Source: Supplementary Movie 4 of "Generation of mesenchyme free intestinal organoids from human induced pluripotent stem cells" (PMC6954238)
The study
The authors differentiate human iPSCs into intestinal organoids in serum-free medium and test whether they can be used to measure function of CFTR, the channel mutated in cystic fibrosis. Organoids are compared with and without forskolin, which raises cAMP.

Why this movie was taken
It is a DMSO condition, without forskolin. The line carried ΔF508 CFTR on both alleles and was gene-edited to correct one. Organoids, about day 30, sit in Matrigel in differentiation medium that itself contains cAMP. Single panel, greyscale, apparently transmitted light, no fluorescent marker. The printed clock (h:min:s) runs from 0:00:00 to 18:35:00, about 5 min per frame (methods state imaging every 2.5 min). Scale bar 250 µm.

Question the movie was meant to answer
How do the size and appearance of these organoids behave over about 19 h without forskolin?

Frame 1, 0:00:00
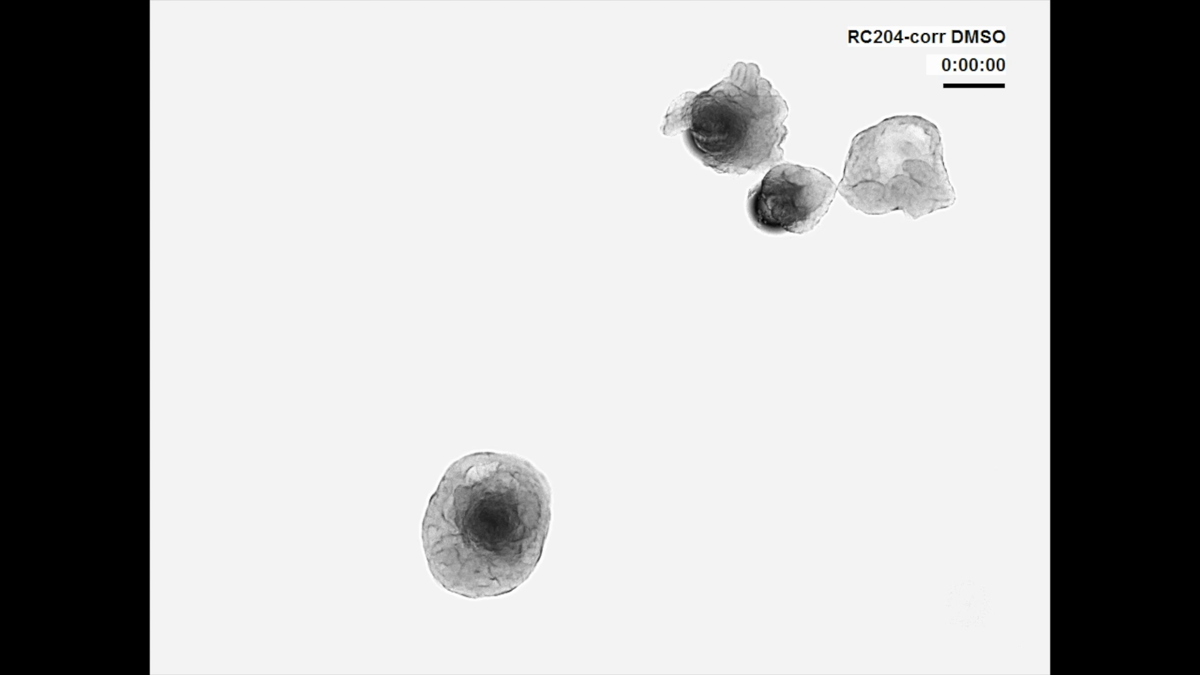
Each organoid is a closed epithelium, made from human iPSCs, enclosing a lumen and embedded in Matrigel. In intestinal epithelium generally, cAMP activates protein kinase A, which opens apical CFTR. Chloride and bicarbonate leave the cells, sodium follows and water enters the lumen by osmosis, so a sealed organoid swells. ΔF508 CFTR misfolds and mostly fails to reach the membrane. These cells carry one repaired allele, which should restore some secretion. DMSO is the vehicle control, but the medium already supplies cAMP, so this movie tests the baseline without added forskolin rather than an unstimulated epithelium; swelling here would not be surprising. A lumen alone is not proof of CFTR either: in other iPSC-derived intestinal organoids, CF and non-CF lines both have one before stimulation (PMC8699884).

Four organoids start in different states. The isolated one is oval, about 0.55 by 0.62 mm, with a smooth outer edge, creased walls and a small pale pocket that is probably open lumen. Of the clustered three, one is thin-walled and translucent, its wall folded and angular rather than taut; the largest bears bud-like lobes; the small one is mostly hidden. The very dark, round bodies over the isolated, largest and small organoids are probably not tissue: their rims are circular, and two of them extend past the epithelial edge, as gas bubbles in or on the gel would. The slack, folded walls suggest little luminal pressure and leave room to expand, though a single frame cannot show whether fluid is being secreted.

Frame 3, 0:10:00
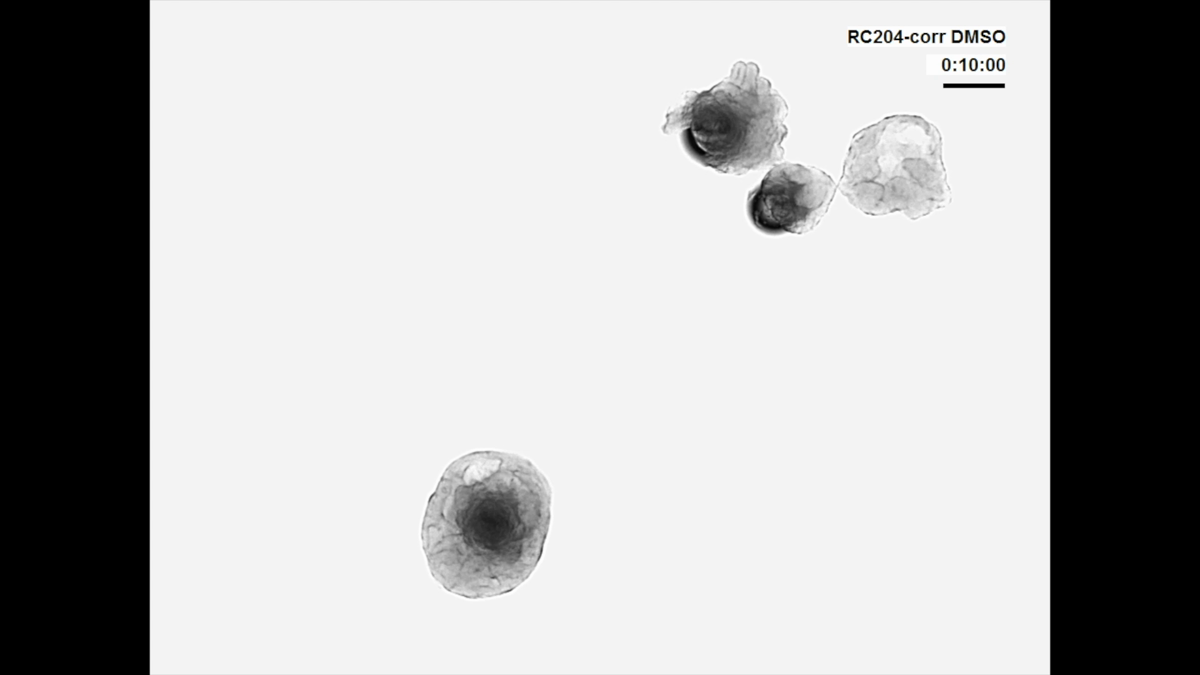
The epithelia rearrange slightly inside nearly constant outlines, so over these ten minutes there is no clear swelling. In the thin-walled organoid the folds shift and the pointed outer corner draws in by roughly 20 µm and becomes blunter, mostly in the first five minutes. Its pale area brightens in the same single step, but the isolated and largest organoids lighten then too, so this is mostly a change in the image rather than lumen opening. The isolated organoid's outline gains only about 1% in area, while the pale pocket beside its dark centre becomes larger and more sharply bounded. The dark round body over the small clustered organoid has barely begun to shrink.

Early fluid entry could enlarge the isolated organoid's pocket: a slack, folded wall can unfold and round up before it has to stretch, so the lumen may gain volume with little change in outline. Cell contraction or tissue settling could also shift the folds. Fluid secretion is therefore plausible but not yet shown.

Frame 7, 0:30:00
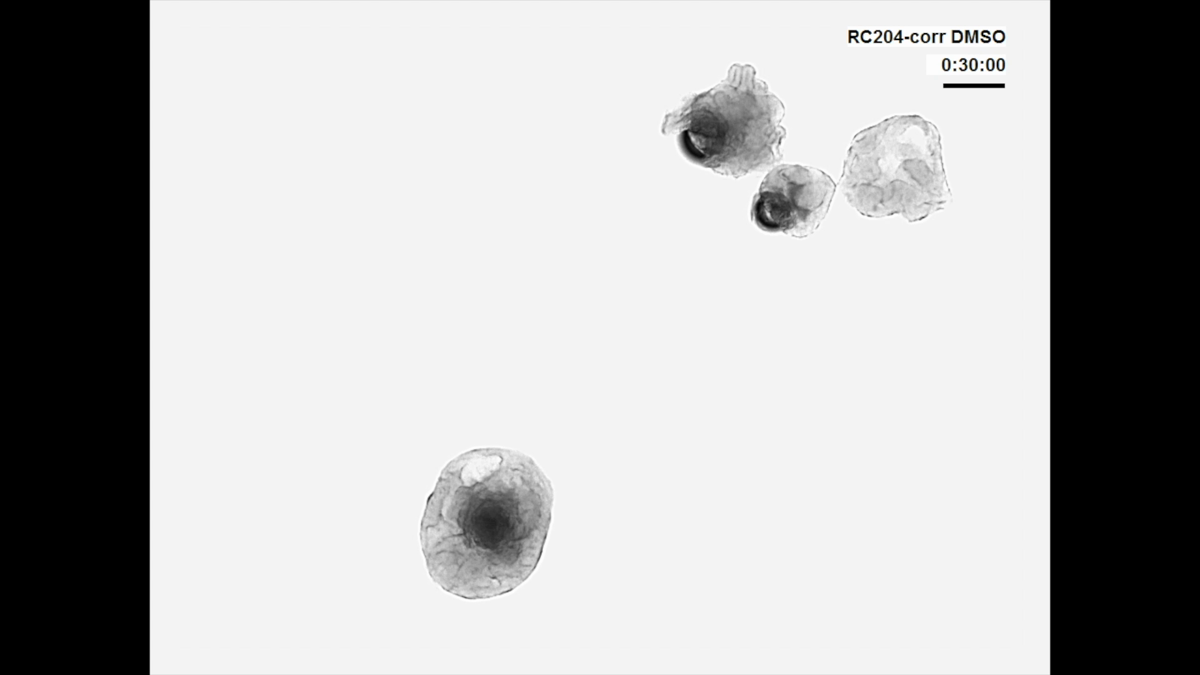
The isolated epithelium has begun to expand slowly. Its outline widens by about 2% in both directions, or 3 to 4% in area, with a small gain at nearly every time point, while its pale pocket becomes brighter and better defined. Slow fluid secretion supported by the medium's cAMP would fit, though the total gain is still small.

The small clustered organoid is being uncovered rather than rearranged. The dark round body on its flank contracts toward a compact circle with a bright interior, and paler rounded compartments separated by a darker partition appear where it had been. A similar body on the largest organoid shrinks as well, exposing its lobes. Smooth circular rims that overhang the epithelial edge fit gas bubbles dissolving, so the clearing of these two organoids is not evidence that fluid is separating their walls, and neither outline grows clearly.

In the thin-walled organoid, the pale area narrows a little as folds shift, so nothing yet suggests that it is filling.

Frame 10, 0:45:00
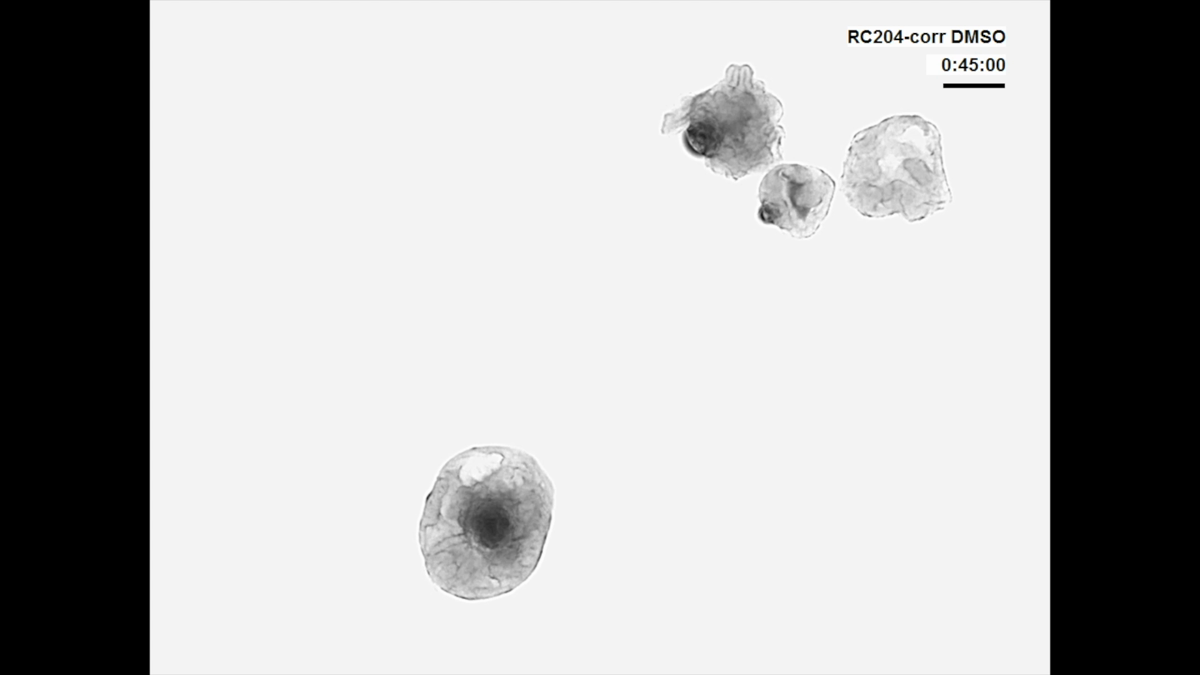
The isolated epithelium gives the clearest sign of filling: its outline widens by another 1 to 2% in each direction, about 3% in area, and its pale pocket enlarges slightly, consistent with slow luminal filling under the medium's cAMP.

The dark round body on the small clustered organoid shrinks from roughly 165 to 95 µm across, and the one on the largest organoid shrinks too. Shrinkage that speeds up as the radius falls fits gas bubbles dissolving in or beside the Matrigel. The compartments and partition now exposed in the small organoid were probably there all along, so their clearing is not evidence of secretion.

The thin-walled organoid keeps its slack, folded outline, and the largest retains its buds, so neither shows clear swelling.

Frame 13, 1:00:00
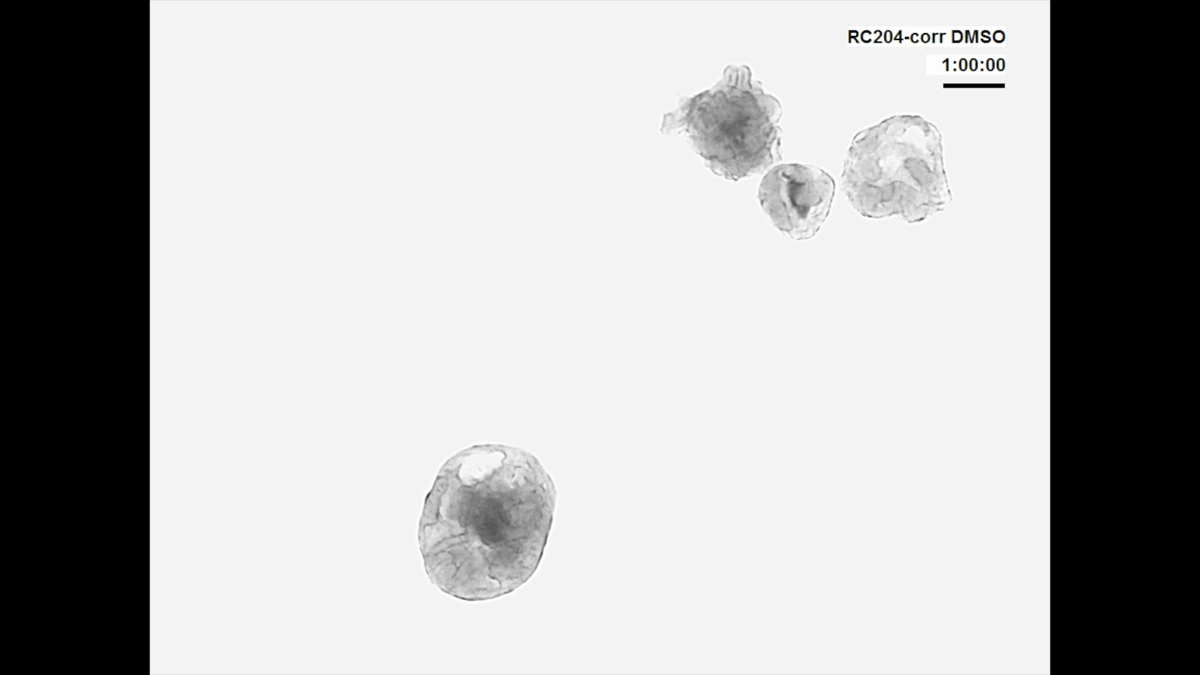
The isolated organoid keeps expanding slowly, and swelling is now the better reading. Its outline widens by another 2% or so in both directions, continuing the same trend since 0:10, while its pale pocket enlarges slightly and its smooth contour is kept. Growth on every side with a filling lumen fits fluid secretion, probably through CFTR from the repaired allele under the medium's cAMP, although this movie cannot identify the channel and slow flattening of the tissue could contribute.

Its dark centre fades and loses its round edge, mostly after 0:50. Most of that darkness was probably the shadow of another dissolving bubble, out of focus, lying over thicker tissue, so the fading is weak evidence of wall thinning.

The other bubbles disappear completely, the small organoid's by 0:50 and the largest's by 1:00, while the tissue beneath keeps its partition and buds. None of the three clustered epithelia clearly enlarges, so any net secretion there is too small to see.

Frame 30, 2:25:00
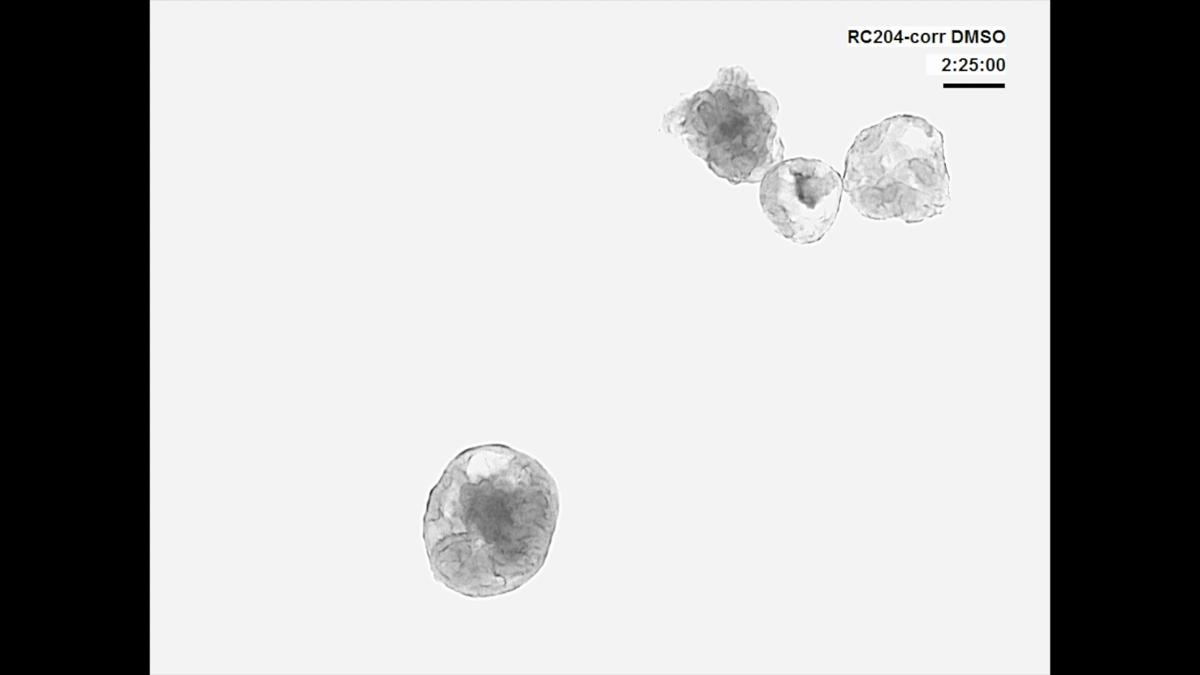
The isolated epithelium fills and then partly deflates. Its outline widens by another 6 to 7%, about 11% in area, up to 1:55 as the pale lumen enlarges, then loses 7 to 8% by 2:25, ending slightly smaller than at 1:00. The lumen narrows and the dense tissue crowds together and darkens. The loss begins gently and speeds up from one time point to the next. A gap of fixed size in a pressurised wall would drain fastest at first, so a leak that widens, or wall contraction that builds up and drives fluid out, fits better than a single burst. No tear or expelled material is visible. Slow absorption fits the speed less well.

The small clustered organoid now swells clearly, growing by roughly 10 to 14% and rounding up, while a bright lumen opens around its dense mass and its wall reaches both neighbours. With its bubble long gone, this is good evidence of fluid secretion under the medium's cAMP, though it does not identify CFTR.

The thin-walled organoid keeps its size and folds. The largest shows more distinct lobes without clear enlargement, so any secretion there is not producing measurable swelling.

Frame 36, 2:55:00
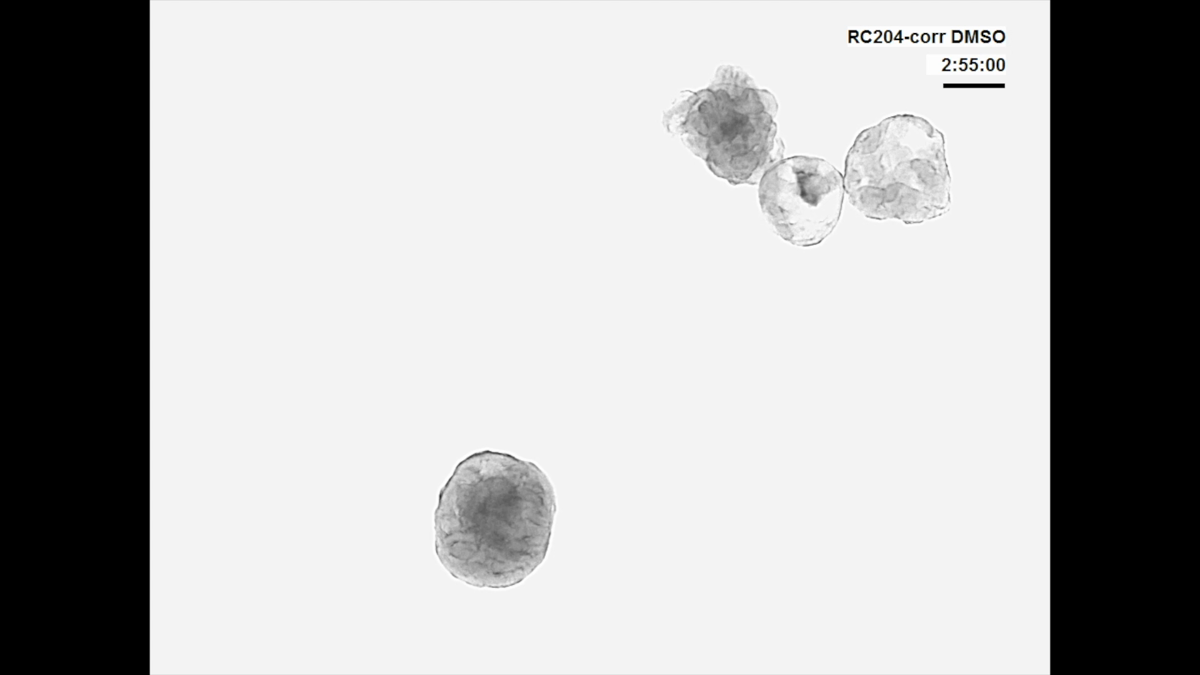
The isolated epithelium keeps collapsing. It loses another 10% or so in both directions, nearly a fifth of its outline area, and it shrinks fastest over the first 15 minutes, then nearly levels off by 2:45. Its pale lumen closes to a faint remnant, the tissue darkens throughout as the walls crowd together, and the edge turns slightly scalloped. The loss that had been speeding up therefore peaks here and then slows as little fluid is left. A leak that opened progressively, contraction of the wall, or both could give this course, and slowing alone cannot separate them. No rupture or expelled contents are visible.

The small clustered organoid does the opposite, growing another 2 to 5% and becoming rounder around a clearer lumen, so its net secretion continues. Opposite responses in the same medium argue against a bath-wide osmotic change and point to differences in how well each epithelium retains fluid. The thin-walled and largest organoids keep their size.

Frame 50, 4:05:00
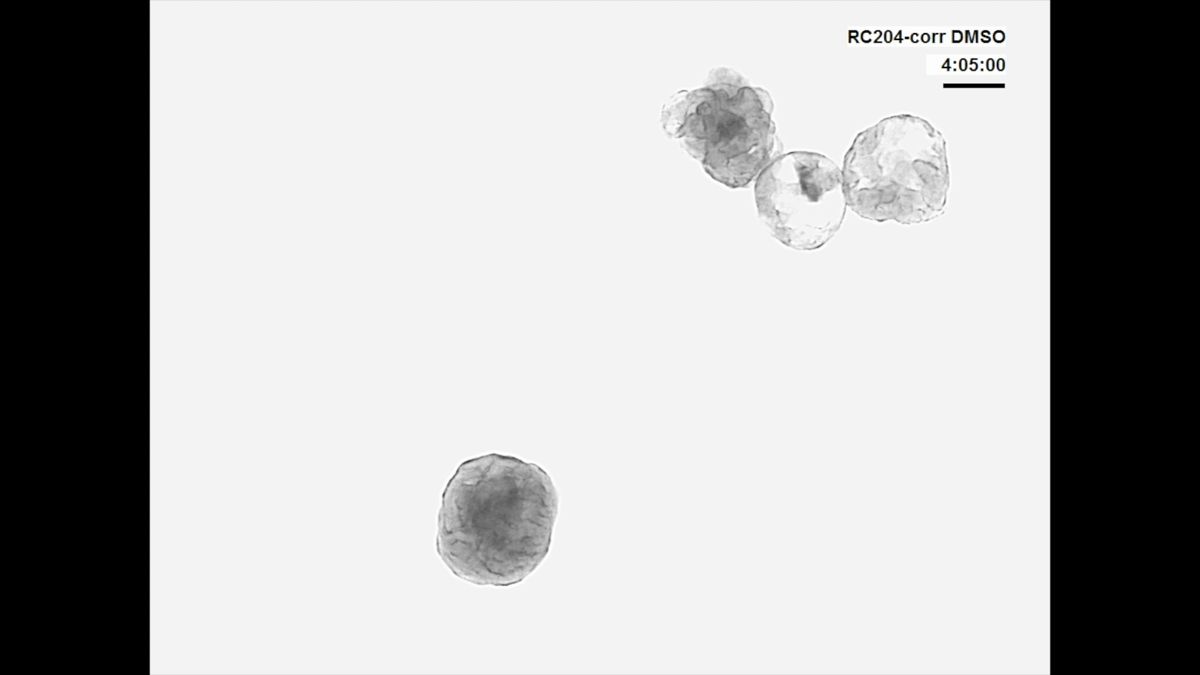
The small clustered epithelium keeps filling steadily. It widens by another 7 to 9%, which would mean roughly a quarter more volume if its depth grew in proportion. The wall becomes rounder and paler while the dense mass attached to it stays about the same size, so the gain is mostly luminal fluid rather than new tissue. Secretion under the medium's cAMP still outpaces any leak or absorption.

The isolated epithelium has reached the end of its collapse but has not refilled. It shortens by only 3 to 4% in one direction and holds its width, while the last pale lumen nearly disappears into dark, creased tissue. A leak that remains open, weak secretion or sustained wall contraction could each keep it collapsed, and the movie cannot separate them.

The thin-walled organoid rounds slightly at its lower corner without widening, and the largest shows rounder, more sharply bounded lobes. Both could reflect a little filling that unfolds slack walls, but neither clearly swells.

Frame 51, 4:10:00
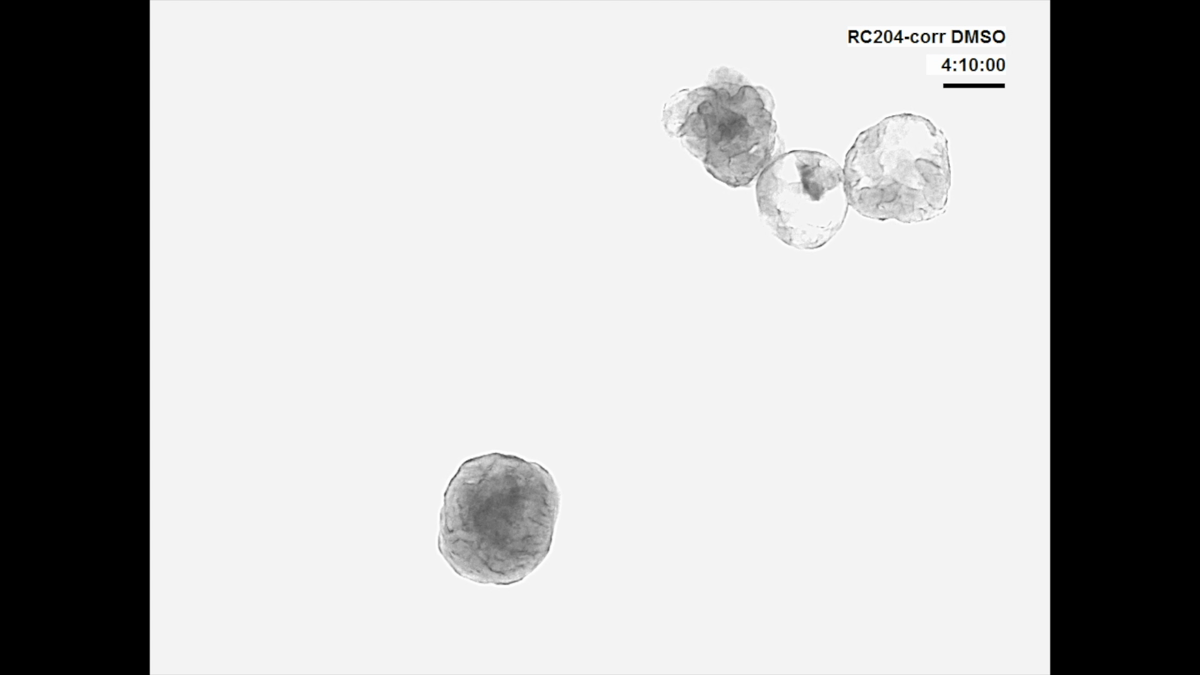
None of the four epithelia visibly changes its filling state in these five minutes. All of them move together by about the same tiny amount, which is drift of the sample or stage rather than movement of tissue. The small clustered organoid stays round around its clear lumen, with the dense mass still attached to the wall, and widens by 1% at most. At its recent pace of 7 to 9% in 70 minutes, only about 0.6% would be expected here, so this neither confirms nor contradicts continuing secretion. It does show that the epithelium is still holding its fluid, with no loss like the isolated organoid's.

The isolated epithelium remains collapsed and dark, with the same creases and no lumen reopening, so any secretion there is still not being retained as visible volume. The thin-walled organoid keeps its folds and the largest its lobes.

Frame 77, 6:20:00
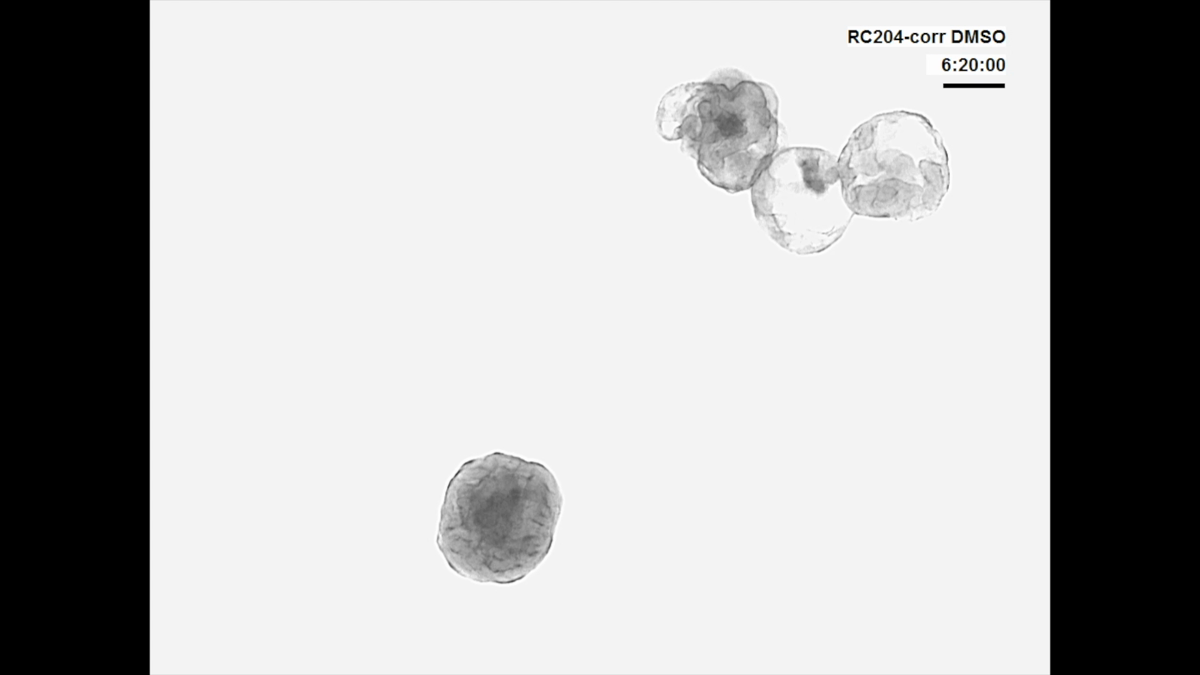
All three clustered epithelia are now filling, so baseline secretion is no longer evident only in the small organoid. The small one grows steadily by another 11 to 12% in height up to 6:10, perhaps a third more volume if the other dimensions follow, around a dense mass that does not grow with it. It then gives some back at once: by 6:15 its free upper edge drops by about 25 µm and the organoid loses 5 to 6% of its height, while its opposite edge and its clear lumen hold. After hours of steady gain, a step this quick fits a brief partial leak from a wall under rising tension better than absorption, though a small twitch of contraction is possible and no breach is visible.

The thin-walled organoid unfolds first: its angular corners round off and its upper wall smooths, while width grows by only about 5%. This supports the idea that slack wall takes up fluid before it stretches. The largest widens by 6 to 8%, mainly as its side lobe opens into a clear chamber and its body becomes smoother, so local lumens are probably inflating.

The isolated epithelium regains at most 3% in one direction and stays dark and creased, so refilling is not established; it may still leak or secrete weakly.

